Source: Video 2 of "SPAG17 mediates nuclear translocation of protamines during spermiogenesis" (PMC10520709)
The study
The authors compare male germ cells and sperm from wild-type mice and mice lacking SPAG17, a protein first described in the central pair of the flagellar axoneme. They test whether SPAG17 takes part in moving protamines, the small proteins that package sperm DNA, from cytoplasm to nucleus.

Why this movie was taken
It is a control observation on the sperm used in the study, paired with a wild-type movie. Sperm from adult Spag17/Sox2-Cre knockout mice were collected from the cauda epididymis in pre-warmed (35 °C) Medium 199 with 4 mg/ml BSA and viewed by phase contrast light microscopy. There is one panel and no fluorescent marker. The paper does not identify the other particles in the field. The file has 266 frames; no frame interval, clock or scale bar is given.

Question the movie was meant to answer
What is the motility of sperm from Spag17 knockout mice?

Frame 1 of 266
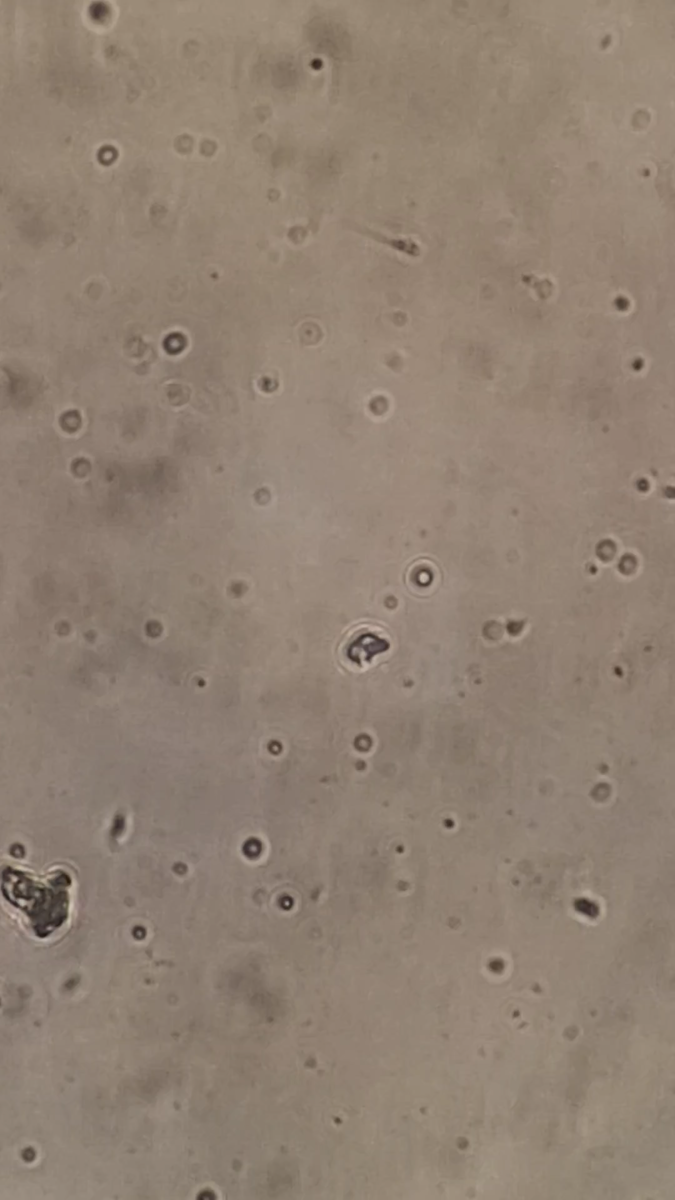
A mouse sperm is a haploid nucleus, normally packed tight by protamines into a hooked head, driven by a long flagellum. Mitochondria in the midpiece and glycolysis further along the tail supply ATP to the dynein arms of the axoneme, which slide neighbouring doublet microtubules. The central pair and radial spokes help regulate which dyneins pull and when, turning sliding into a travelling bend. SPAG17 belongs to a central-pair projection, so its loss would be expected to disturb this control. Sperm normally acquire the capacity to swim during passage through the epididymis and begin vigorous movement once released from the cauda into warm medium, so this preparation asks whether the knockout cells can do so.

The suspension here holds very few recognisable sperm. The clearest candidate, in the upper part of the field, has a small dense head-like end and a faint tapering tail; its axoneme cannot be resolved, and one frame cannot say whether it beats. Most other bodies are round with no visible flagellum, alongside two irregular, refractile masses. They could be detached heads, immature germ cells, cytoplasmic droplets or debris, but the paper does not identify them. Dark, oval, blurred bodies near the larger mass may simply lie out of focus. Motility therefore remains undetermined.

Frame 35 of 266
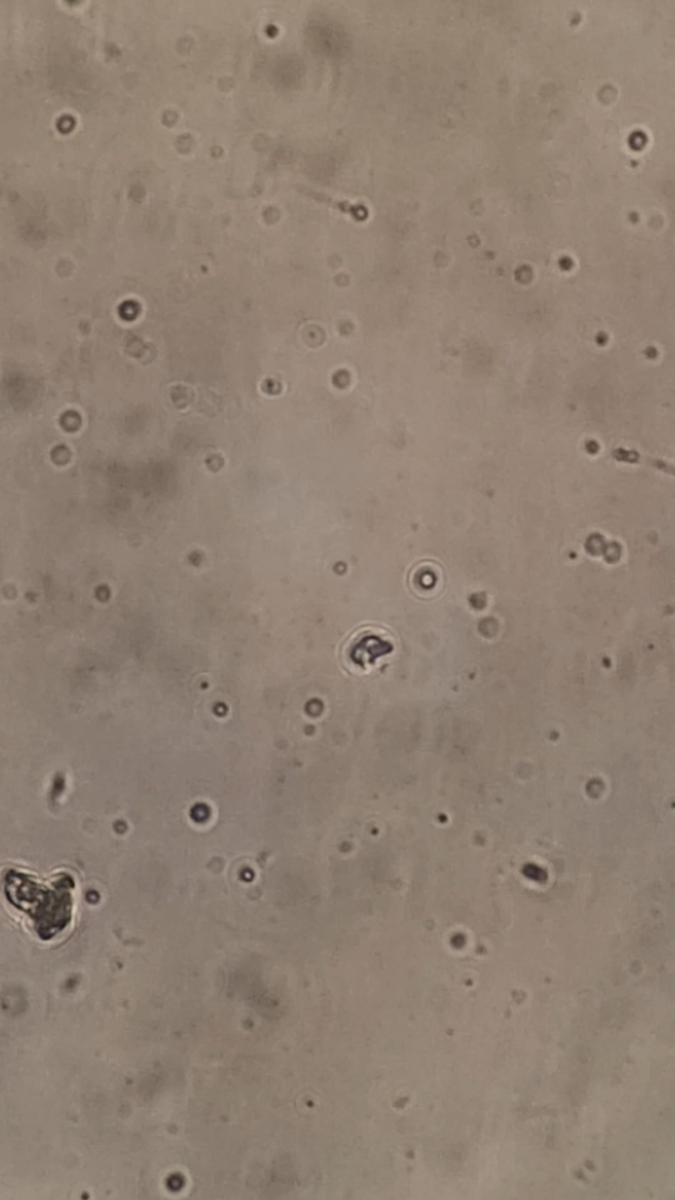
The knockout sperm are being carried by the medium, with no sign so far that they are driving themselves. The sperm seen earlier moves by about the same distance and in the same direction as the round bodies around it. It also moves roughly tail-first, whereas a propulsive mouse sperm advances head-first. A second sperm enters with its head leading and its tail trailing, but it keeps pace with a tailless dot beside it, so its orientation alone does not indicate swimming. The irregular masses and a few round bodies barely move, probably because they are stuck to the glass, so flow explains the drift better than stage movement.

Neither visible tail shows a clear travelling bend. This fits axonemes whose dynein activity is not producing an effective wave, as expected if loss of SPAG17 impairs central-pair control. Low ATP or dead cells would look the same, and weak twitching could be missed in such faint tails. The first head now looks rounder, possibly from passive rolling or a focus change.

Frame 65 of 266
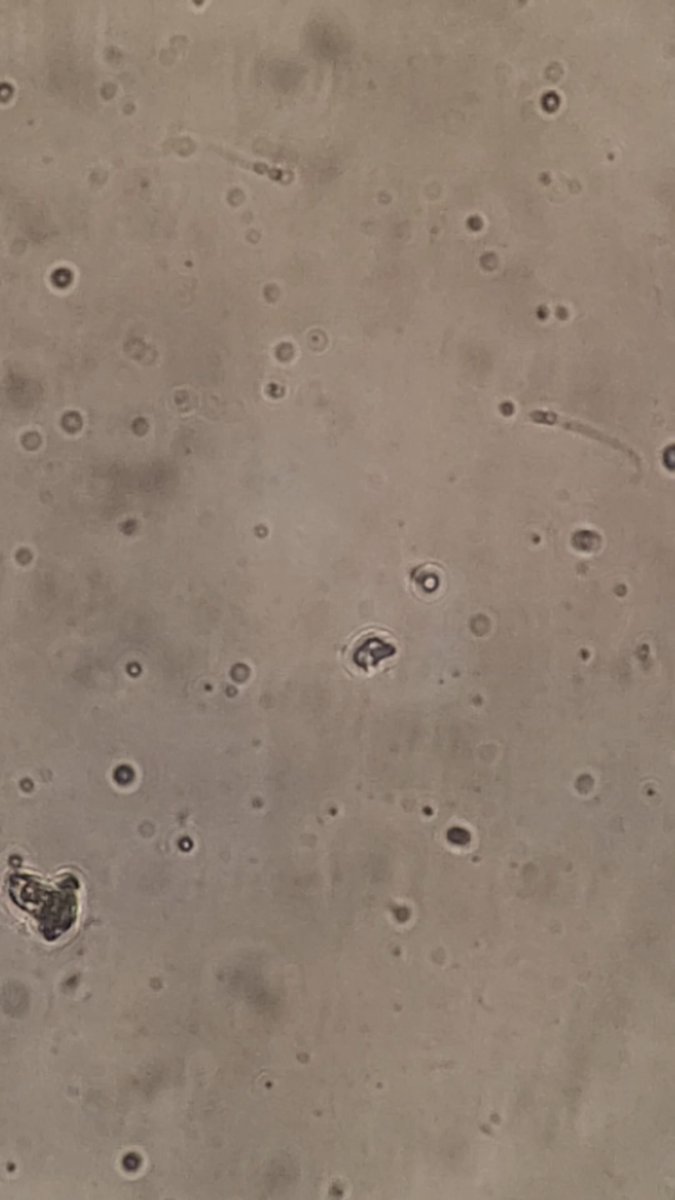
The knockout sperm still show no self-propulsion; the medium is doing the transporting, and a sudden change in that flow now makes it plain. At about frames 38 to 45 both sperm quicken by more than half and veer to one side, then return to nearly their earlier heading while keeping the higher speed. Tailless bodies widely separated across the field quicken and veer over the same frames, while the irregular masses and a few small dots stay put. One sperm faces forward and the other backward, so cells steering themselves could not readily produce this shared change.

The second sperm is now the better test, because more of its flagellum has entered view. It keeps a similar shallow curve as it drifts, with the distal end turned to one side and no resolved bend travelling from base to tip. The axoneme therefore appears passive or stiff, consistent with dyneins that are inactive or not coordinated without SPAG17; sampling could still miss a fast or very small beat.

The first sperm's head looks elongated again. Passive rolling or overlap with another particle could explain this.

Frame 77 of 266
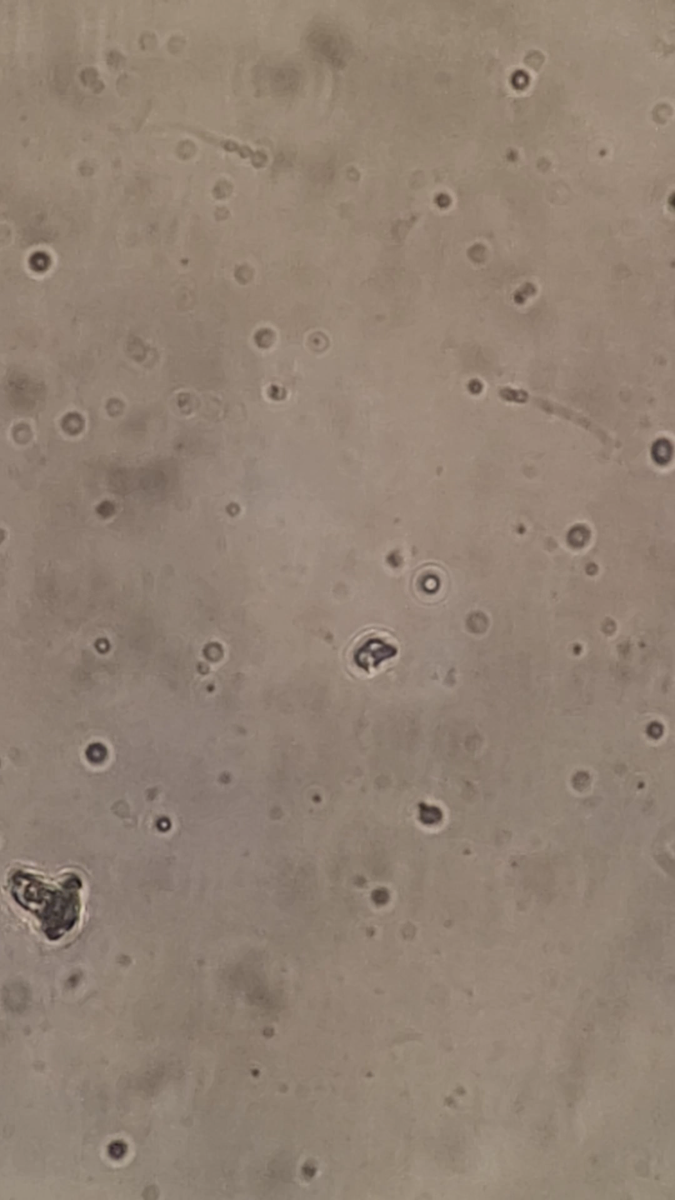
The medium is still carrying the knockout sperm, and the drift now shows layers. Tailless bodies move in nearly the same direction but at different speeds, and some remain fixed. This is expected where fluid near the glass slows and mid-depth fluid runs faster, so a small difference in speed between sperm is no evidence of swimming. The second sperm still keeps pace with the dot ahead of its head, and its tail holds a shallow arc with no bend travelling along it. The axoneme therefore still looks mechanically passive, though this cannot distinguish a SPAG17-dependent control defect from low ATP or death.

The layering also helps explain the first sperm's changing head. Its front end now resolves into a short row of rounded bodies slightly more spread out than before, so one is probably a separate particle at another depth. Elsewhere the oval body overtakes and overlaps a small dot, changing its outline without any activity of its own. Earlier reports of matched drift should be read as drift within this range of flow speeds.

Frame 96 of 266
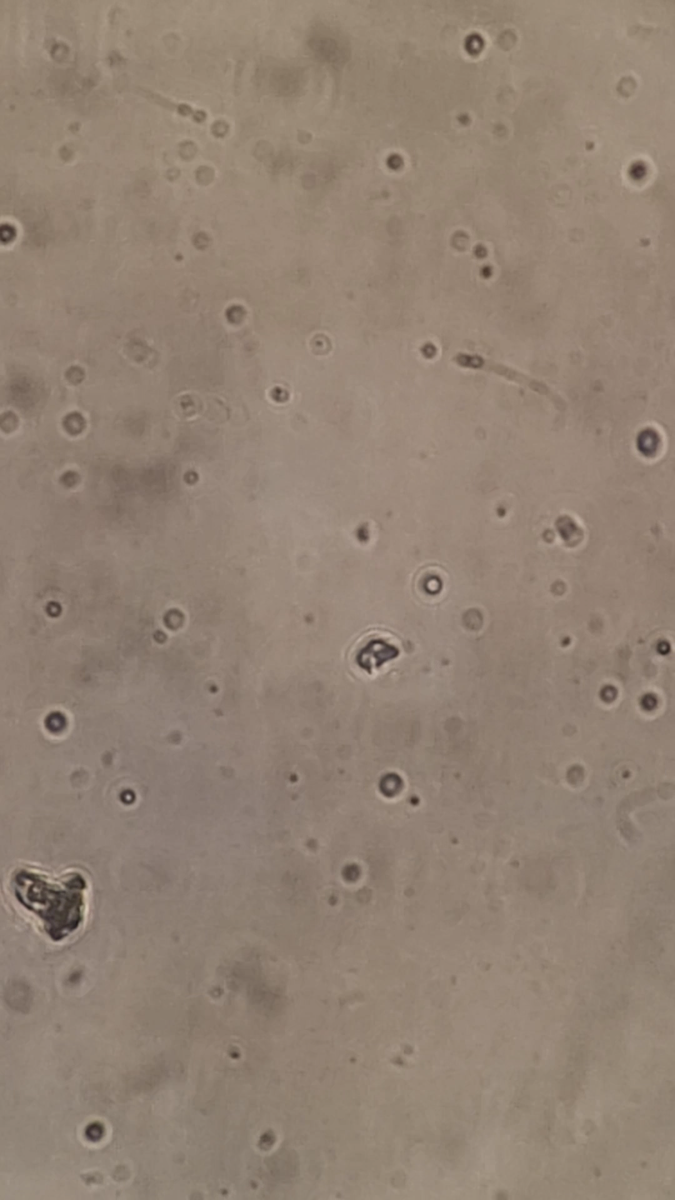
The medium still carries the knockout sperm, and neither visible cell adds propulsion of its own. The second sperm and the tailless dot ahead of its head shift together by nearly the same distance, and the first sperm, although travelling tail-first, covers about as much ground as that dot. The second sperm's flagellum keeps its shallow arc with the distal end turned aside, and no bend passes along it, so its axoneme still behaves like a passive filament.

Flow layering now explains the first sperm's changing head more firmly: the foremost round body falls behind and separates from it, as a particle in slower fluid would. The two rounded bodies left at the base of the tail stay together, so the head end itself may be two-lobed, through a misshapen head, retained cytoplasm or an attached particle. Likewise, the oval body has passed its small dot, which now trails behind.

A faint, strongly curved filament enters at the edge, probably a third sperm's bent tail. It seems to hold its curve while drifting, which could reflect a rigid or folded flagellum, but no head is visible yet. Loss of SPAG17-dependent control, low ATP and death remain indistinguishable.

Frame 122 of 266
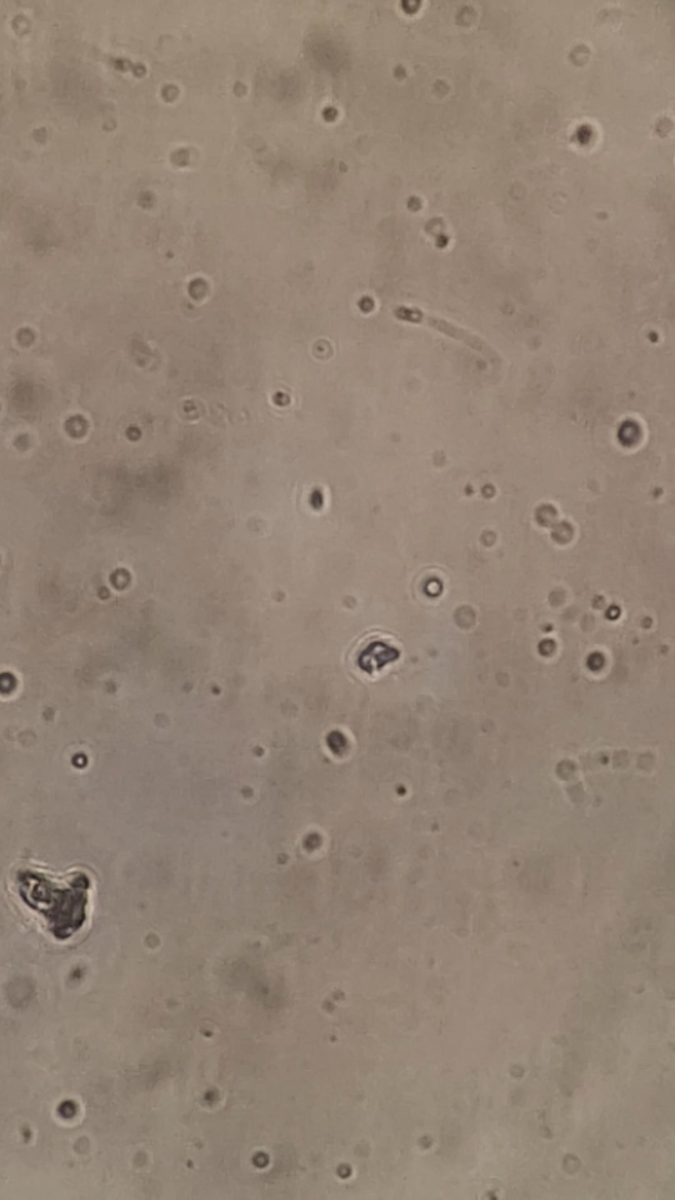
The knockout sperm still do not propel themselves, and their flagella continue to act as passive filaments in the flow. The tailless dot ahead of the second sperm's head moves in the same direction and slightly farther, so the sperm does not outrun an object with no motor; its tail keeps its shallow arc with no bend resolved along it. The first sperm is leaving view tail-first, outpacing the round body that separated from it earlier, as expected for cells in a faster layer of fluid.

The probable third sperm is now further into view and keeps its sharp bend as it drifts, suggesting a stiff or folded tail. The rounded body at the bend is not its head: the slower-moving body was already there, and the filament has drifted over it. A row of bodies lies along the rest of the filament; the small dark dot among them is a slower particle being passed, but one at the far end could be its head.

Three shapes held during drift strengthen the case against vigorous beating, but do not exclude small twitches or separate an axonemal defect from low ATP or death.

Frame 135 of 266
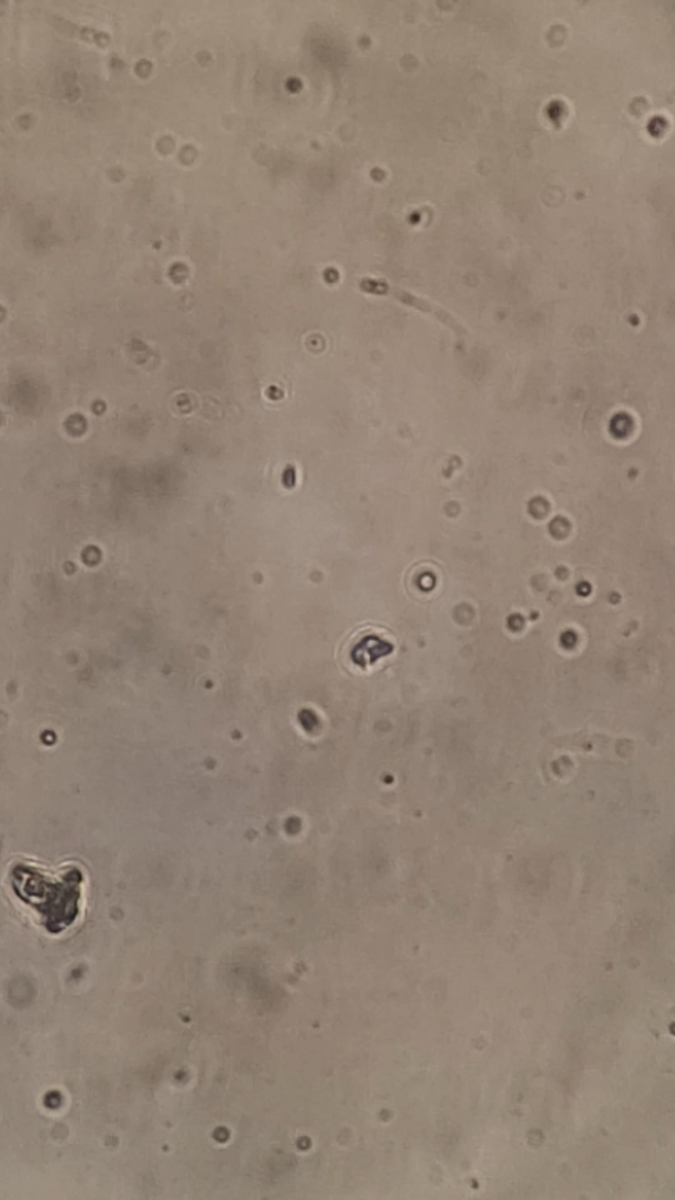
The flow still carries the knockout sperm, and no flagellum adds visible thrust. At about frames 127 to 131 the second sperm surges along its path, but this is not a swimming stroke: the tailless dot ahead of its head surges with it, and the irregular masses and the ring-like body, otherwise stuck, jump the same way by about a third of the sperm's head-end length. Some tailless bodies elsewhere hardly respond. A small knock that shifted one glass surface and dragged the nearby fluid would probably explain this.

The second sperm's tail keeps the same shallow arc with no travelling bend through the surge, so the axoneme still behaves like a passive filament. The first sperm, at the edge of view, moves tail-first by nearly the same amount as the second moves head-first, which swimming would not readily produce.

The probable third sperm's bent filament slides past the slow body near its bend, supporting the view that this body is not its head. Its folded end is now fainter, probably from a focus change or overlap, so it cannot be read as a beat. Dyneins lacking SPAG17-dependent control, low ATP and death remain indistinguishable.

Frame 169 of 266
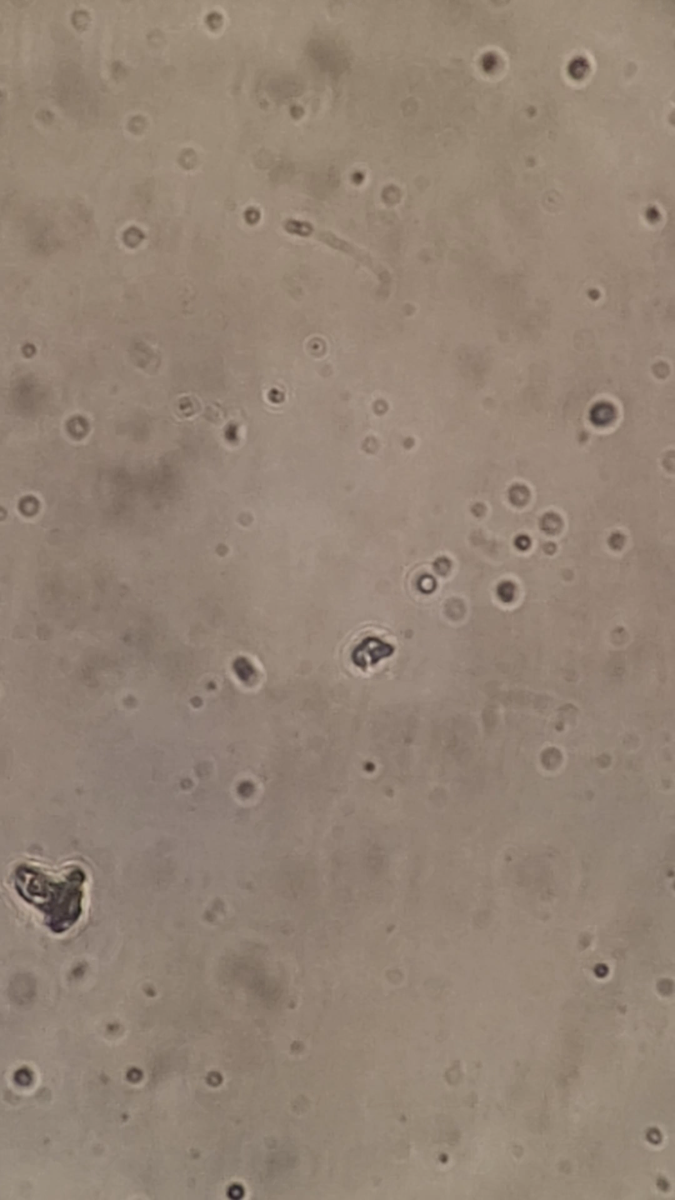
The second knockout sperm still moves only with the medium. Its displacement nearly equals that of the tailless dot ahead of its head, and its progress is steady, without surges. A beating flagellum would normally swing the head from side to side as bends pass along it, but this head holds its angle to within a few degrees and the tail keeps its arc with the distal end turned aside. No effective dynein-driven wave is reaching either end of the cell, within what this sampling can resolve. The first sperm has left view.

The probable third sperm's bent filament has now drifted clear of the slow body, confirming that the body is not its head. Its folded end is visible again, so the earlier fading was optical and the bend is persistent. A rounded body at the far end of the filament keeps its distance from the bend while other particles slide past, so it is probably attached and could be the head.

The stuck bodies creep together, slightly against the flow, so the slide or camera is probably shifting a little. Whether lost SPAG17 control, low ATP or death explains the passivity remains open.

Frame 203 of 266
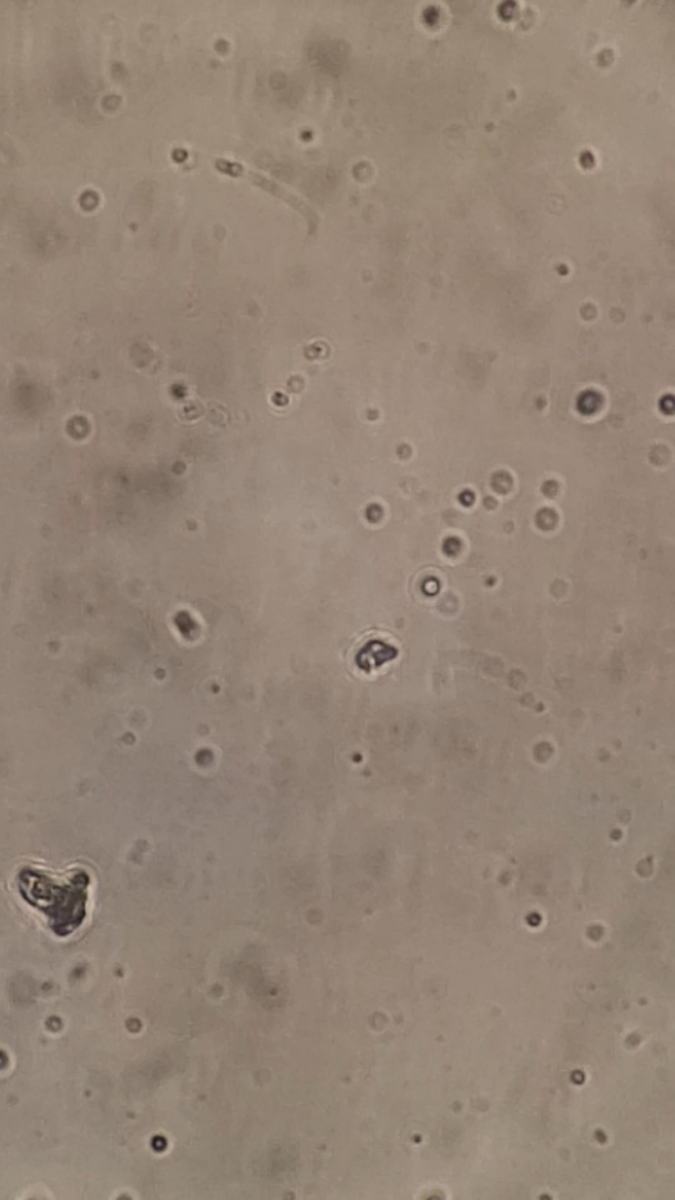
The second knockout sperm is still passive cargo. Its head, its tail tip and the tailless dot ahead of it all move by nearly the same amount, at a steady pace, so the whole cell shifts as a rigid body. A bend travelling down the flagellum would change the tip's position relative to the head, but the tail keeps its shallow arc. Its speed also has no need of a motor, since other tailless round bodies travel just as far, while some drift slower or stay stuck.

The probable third sperm's filament remains curved as it drifts, but it looks more tilted and its folded end has faded again. Slow rotation, a focus change or the round bodies overlapping its other end could explain this; I see no repeating bend that would indicate beating.

The result fits dyneins without SPAG17-dependent coordination, but with so few recognisable cells and no viability or ATP test, death or low energy remains possible.

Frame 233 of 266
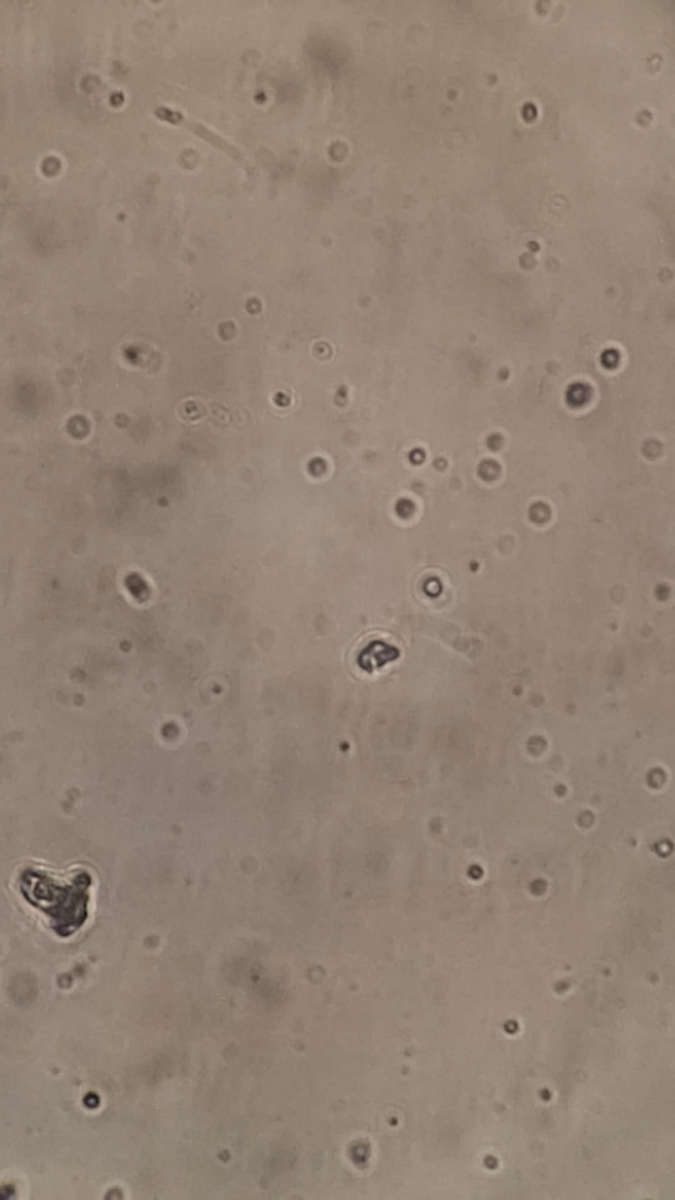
The second knockout sperm is still carried by the medium, and nothing suggests its dyneins are contributing thrust. Its head advances steadily, turning by only about two degrees and without swinging back, still behind the tailless dot, while a tailless body far below in the field travels about as far. The flagellum looks straighter in this frame because its distal hook fades near a fixed blurred patch. Followed over neighbouring frames, the hook is faint but still turned to the same side, so the axoneme has lost contrast there rather than straightened, and no alternating bend passes along it.

The probable third sperm's filament fades and then reappears, again without a repeating bend. The round bodies at its other end seem to close up and partly merge because another particle drifts across them. The outermost body itself has kept nearly the same distance from the bend, which fits a head attached to a stiff, bent tail.

No further recognisable sperm has clearly entered, so the evidence for immotility still rests on very few cells, and the cause remains unresolved.

